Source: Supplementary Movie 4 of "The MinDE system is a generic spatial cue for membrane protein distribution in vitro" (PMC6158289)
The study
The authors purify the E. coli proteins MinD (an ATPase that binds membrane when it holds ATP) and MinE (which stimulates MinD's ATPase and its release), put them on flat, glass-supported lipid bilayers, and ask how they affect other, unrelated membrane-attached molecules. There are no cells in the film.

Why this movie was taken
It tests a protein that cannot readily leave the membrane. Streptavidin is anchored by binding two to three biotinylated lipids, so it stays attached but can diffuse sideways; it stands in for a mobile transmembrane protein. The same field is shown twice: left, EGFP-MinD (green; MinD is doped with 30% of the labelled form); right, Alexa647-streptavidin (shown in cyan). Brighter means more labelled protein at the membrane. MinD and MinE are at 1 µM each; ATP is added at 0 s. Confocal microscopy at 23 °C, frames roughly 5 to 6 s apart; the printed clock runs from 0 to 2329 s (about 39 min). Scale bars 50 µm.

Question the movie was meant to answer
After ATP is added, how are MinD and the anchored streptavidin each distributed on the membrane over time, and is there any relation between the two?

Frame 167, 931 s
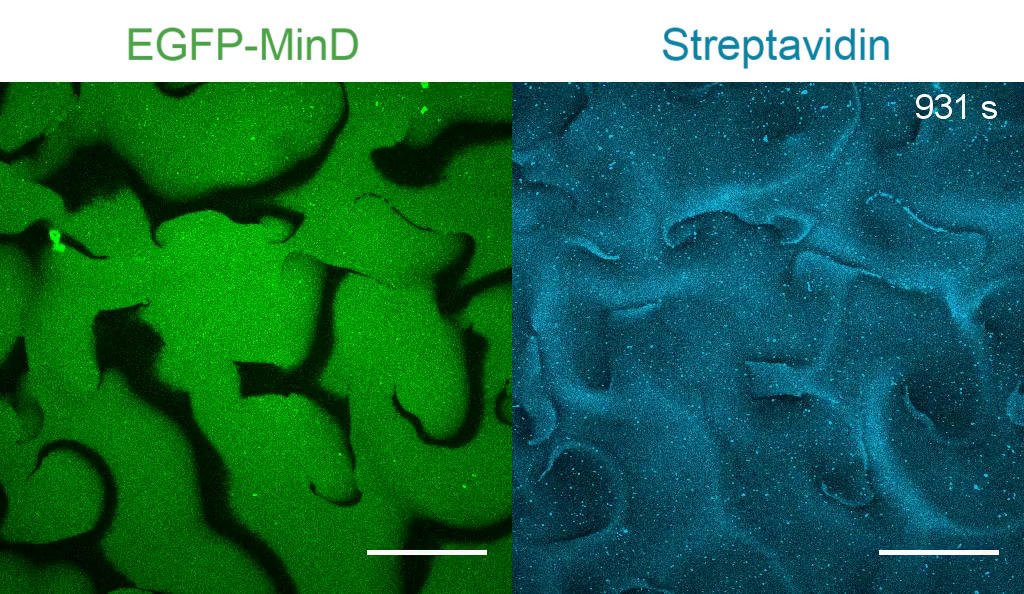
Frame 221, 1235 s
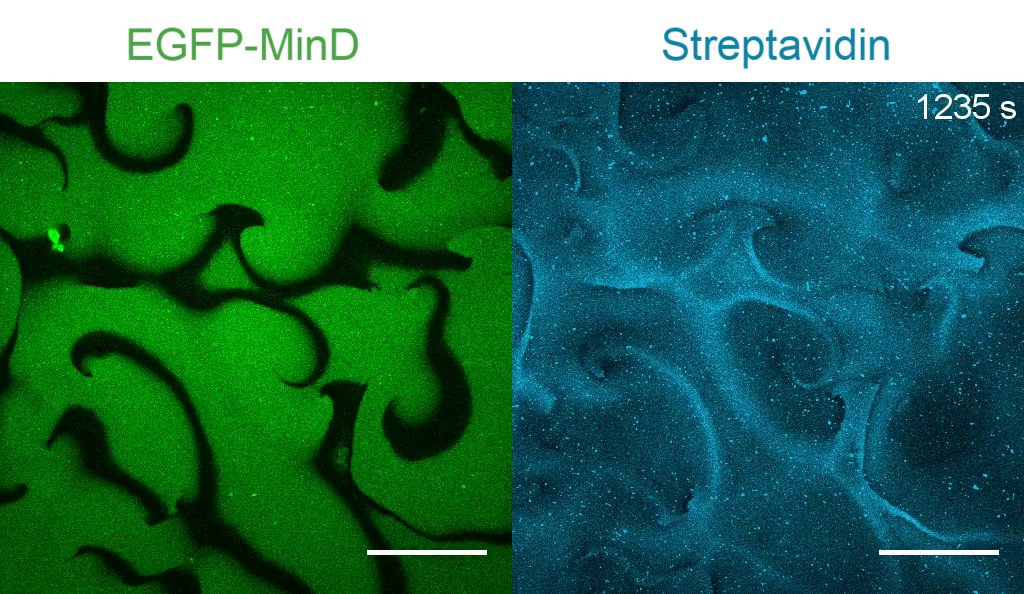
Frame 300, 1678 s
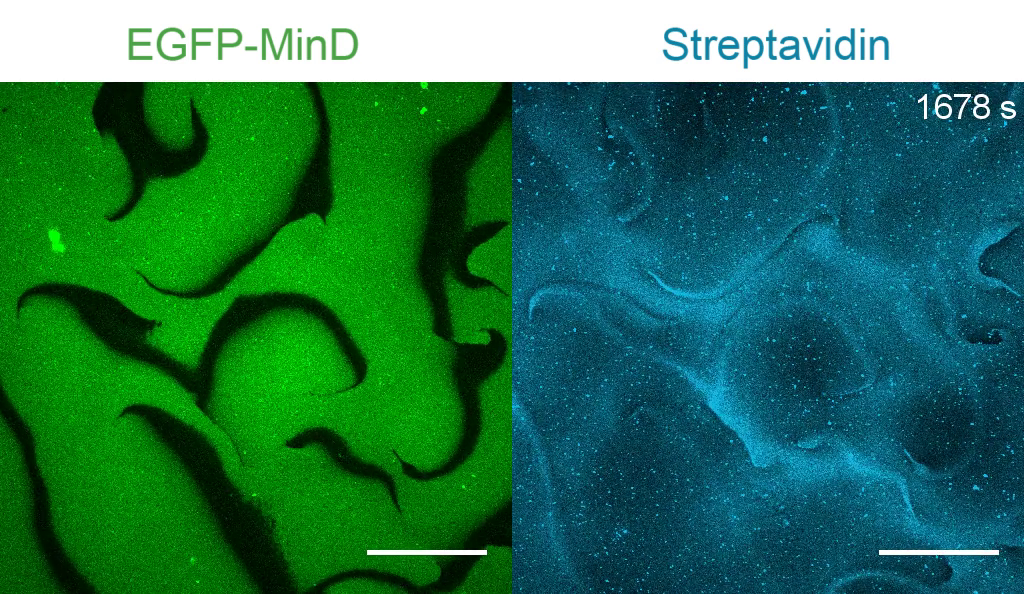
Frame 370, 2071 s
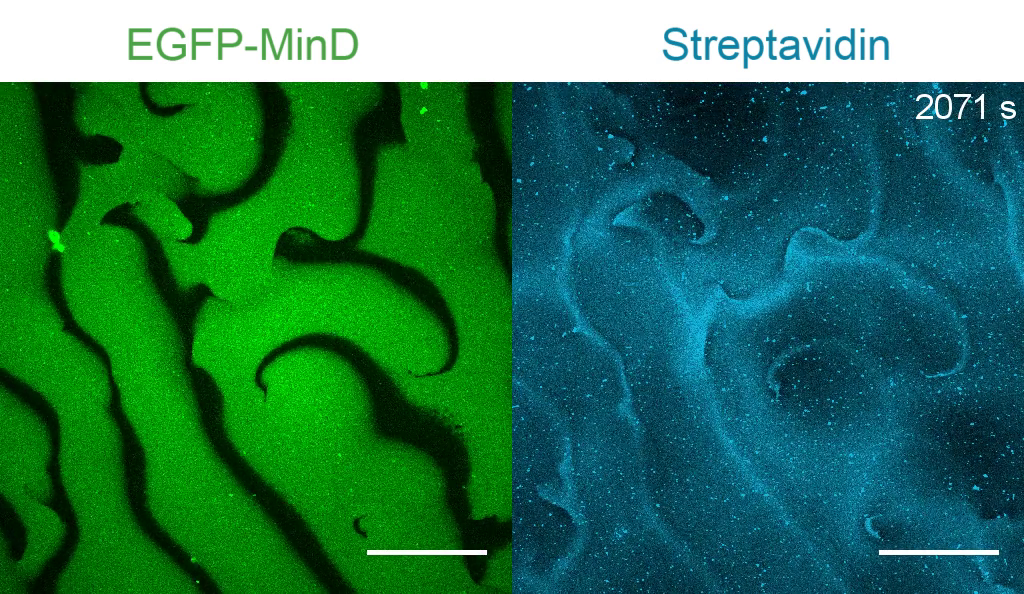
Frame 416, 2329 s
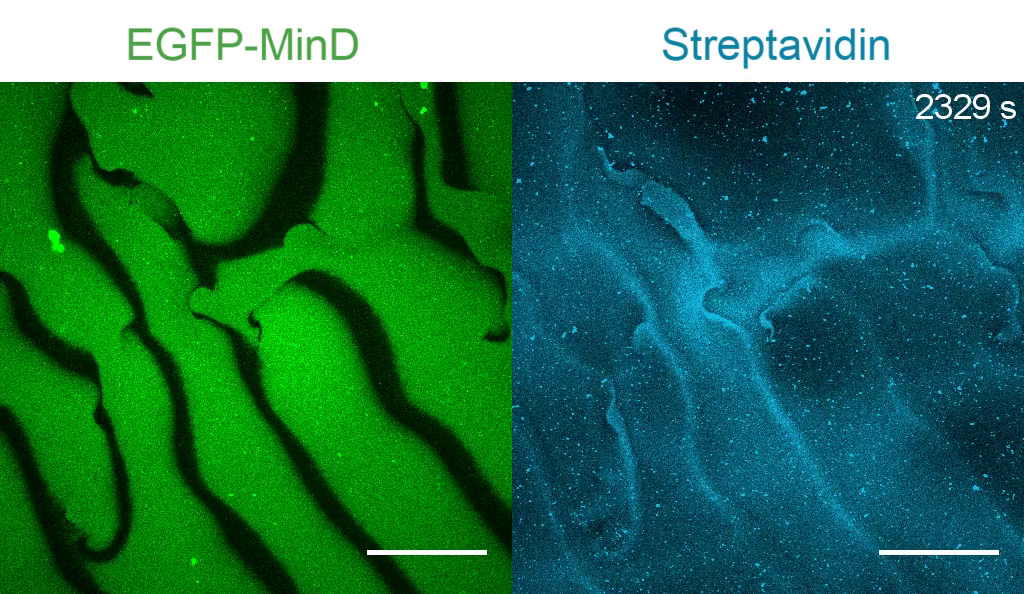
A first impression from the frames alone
A small dome-shaped MinD boundary stays at one spot for about seven cycles while the waves around it rearrange. In the frames, a rounded MinD cap with a gap hooking round it sits at nearly the same place at 1594, 1661, 1678, 1729, 1796, 1863, 1925, 1992, 2060, 2071, 2127, 2194, 2262 and 2329 s, by eye within several micrometres. A related thin arc is already close by at 1526 s. At 1863 and 2194 s, three periods apart, it looks almost the same: a faint soft dome with no full gap. Streptavidin carries a matching kink in its ridge at this spot. Meanwhile the central arm, the upper core and the waves from the left all change. The notes describe moving cores and ridges but no stationary point. In other excitable media, wave ends and phase singularities can pin to small inhomogeneities. Inference: this could be a pinned phase singularity, a balance point between three equal-frequency wave systems, or a site held by the dense streptavidin ridge, which would mean the cargo feeds back on the waves.

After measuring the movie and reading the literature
A fixed seam between out-of-step Min protein waves
In one film of bacterial MinD protein waves on an artificial membrane, a small dome-shaped line stayed within about 3 micrometres of one spot for some six wave cycles, while the waves on its two sides emptied about half a cycle apart.

What cannot be said comes first. This is one seam in one film. Nothing was perturbed, and no repeat without streptavidin exists for this field, so what holds the seam is open.

MinD waves on this membrane usually roam. The first reader noticed a small MinD dome that did not, and it is real. Tracked through every frame, its crest stays within about 3 µm in 12 of 12 one-cycle windows, frames 296 to 413, about six cycles. No frames repeat. It was not there for the whole interval claimed: earlier the same line lay 12-15 µm away, then slid in.

The dome is a seam, not a single wave end. MinD empties above it every 19.46-19.51 frames and below it every 19.32-19.61, and the upper gap trails the lower by 0.31-0.67 of a cycle in every pair measured (6 cycles at 5 neighbouring columns). The changeover takes 2.5 µm. Singularities of both signs lie along it. Heart researchers call such an object a phase defect line (PMC8494009). Two wave systems of equal period meet out of step and neither invades the other. That the equal period keeps the seam still is inference, and it does not explain why so small a kink keeps its shape.

A fixed flaw is less likely: earlier gaps crossed the place freely, no mark shows before waves begin, and specks are no closer than chance. A flaw invisible in both channels is not excluded.

Streptavidin is dense below the seam and sparse above. The paper already reports it gathering at collisions. Its step sharpened as the seam settled, which fits an effect; but density below had begun to rise before the seam arrived, which leaves a cause possible. Across all ridges, density predicts stability only weakly. Stationary spiral cores also occur with FtsA and no streptavidin, so standing still needs no streptavidin. Long stationary lines appear only in this film, even after matching noise, but the difference rests on one or two lines and disappears with a stricter setting.

Nor is the dome the only fixed point: two other sites last as long, and one wave end drifted only 2 µm in 69 frames.

The 1925 s frame is printed in Fig. 3a and Suppl. Fig. 8a, dome unmarked. Alternating zones are known for a MinD mutant (PMC8155659). A targeted search found no such seam in wild-type Min waves. The test is to repeat over many cycles with and without streptavidin and compare seam lifetimes.

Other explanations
(1) Held by dense streptavidin (cargo feeding back). For: streptavidin below the seam was already rising (97 to 111 at y=160) in windows f263-289, before the seam arrived; long-lived long lines occur in this movie (1 of 9 sites of at least 5 cycles is 12 µm or longer; 2 of 7 in the late part) and not in Movie 8 (0 of 8), and this survives matching the noise (1 of 10). Late within-cycle correlation of density with ridge displacement is weakly negative (rho -0.07 to -0.33). Against: the sharp step at the seam was weak before arrival (1.7 per px) and grew to 5-8 per px as the seam settled, as expected if it is an effect; pooled rho -0.10, step rho +0.04, with a measure that discriminates poorly; stationary cores need no streptavidin. About 18%.
(2) Pinned to a membrane flaw unseen in both channels. Against: moved in from elsewhere, earlier free crossing, no mark, no speck excess. Not excluded. About 12%.
(3) One ordinary pinned singularity (the first reader's first idea). Against: an extended line with both charges. About 5%.
(4) Drift, splicing or chance alignment of sampled frames. Ruled out by every-frame tracking. Under 3%.

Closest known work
Nearest for the kind, opened by passages: PMC8494009, cardiac phase defect lines. Same: the two sides of a conduction-block line carry different phase, singularities detected by classical methods sit on it, and the line persists longer than they do. Differs: heart tissue, lines described as arising when a wave meets refractory tissue.
Nearest in the Min system, opened by passages: PMC8155659, MinD Ins3 mutant with standing waves, zones filling alternately. Differs: mutant MinD and field-wide patterns, not one short seam among wild-type travelling waves.
Source, opened: PMC6158289, streptavidin at collision lines.
Seen in search only: PMC9275727 and PMC5552747, PMC9177070 (travelling and standing Min waves).
What is left as new: one case of a static phase-defect line in wild-type Min waves. No hit described it in 9 searches (one aimed at exactly this), which cannot prove absence.

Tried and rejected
Frame splicing: none. Pre-existing mark: none visible. Speck coincidence: not above chance. 'Only stationary point in the field': rejected. 'Seven cycles at one spot': narrowed to about six. Streptavidin density as predictor of pinning: weak, and half of ridge points score zero displacement, so it discriminates poorly. Noise as the reason Movie 8 lacks long lines: tested by adding noise to Movie 4, did not remove them. Run length is sensitive to settings: with less dilation, no Movie 4 line of 12 µm lasts 5 cycles (0 of 8), so that comparison is fragile. It also uses overlapping windows and dilated ridges, so it overstates by about a cycle. Movies 3 and 5 run-length: too few cycles, no test. Hilbert smearing of a pulse-like signal: rechecked with raw gap times.

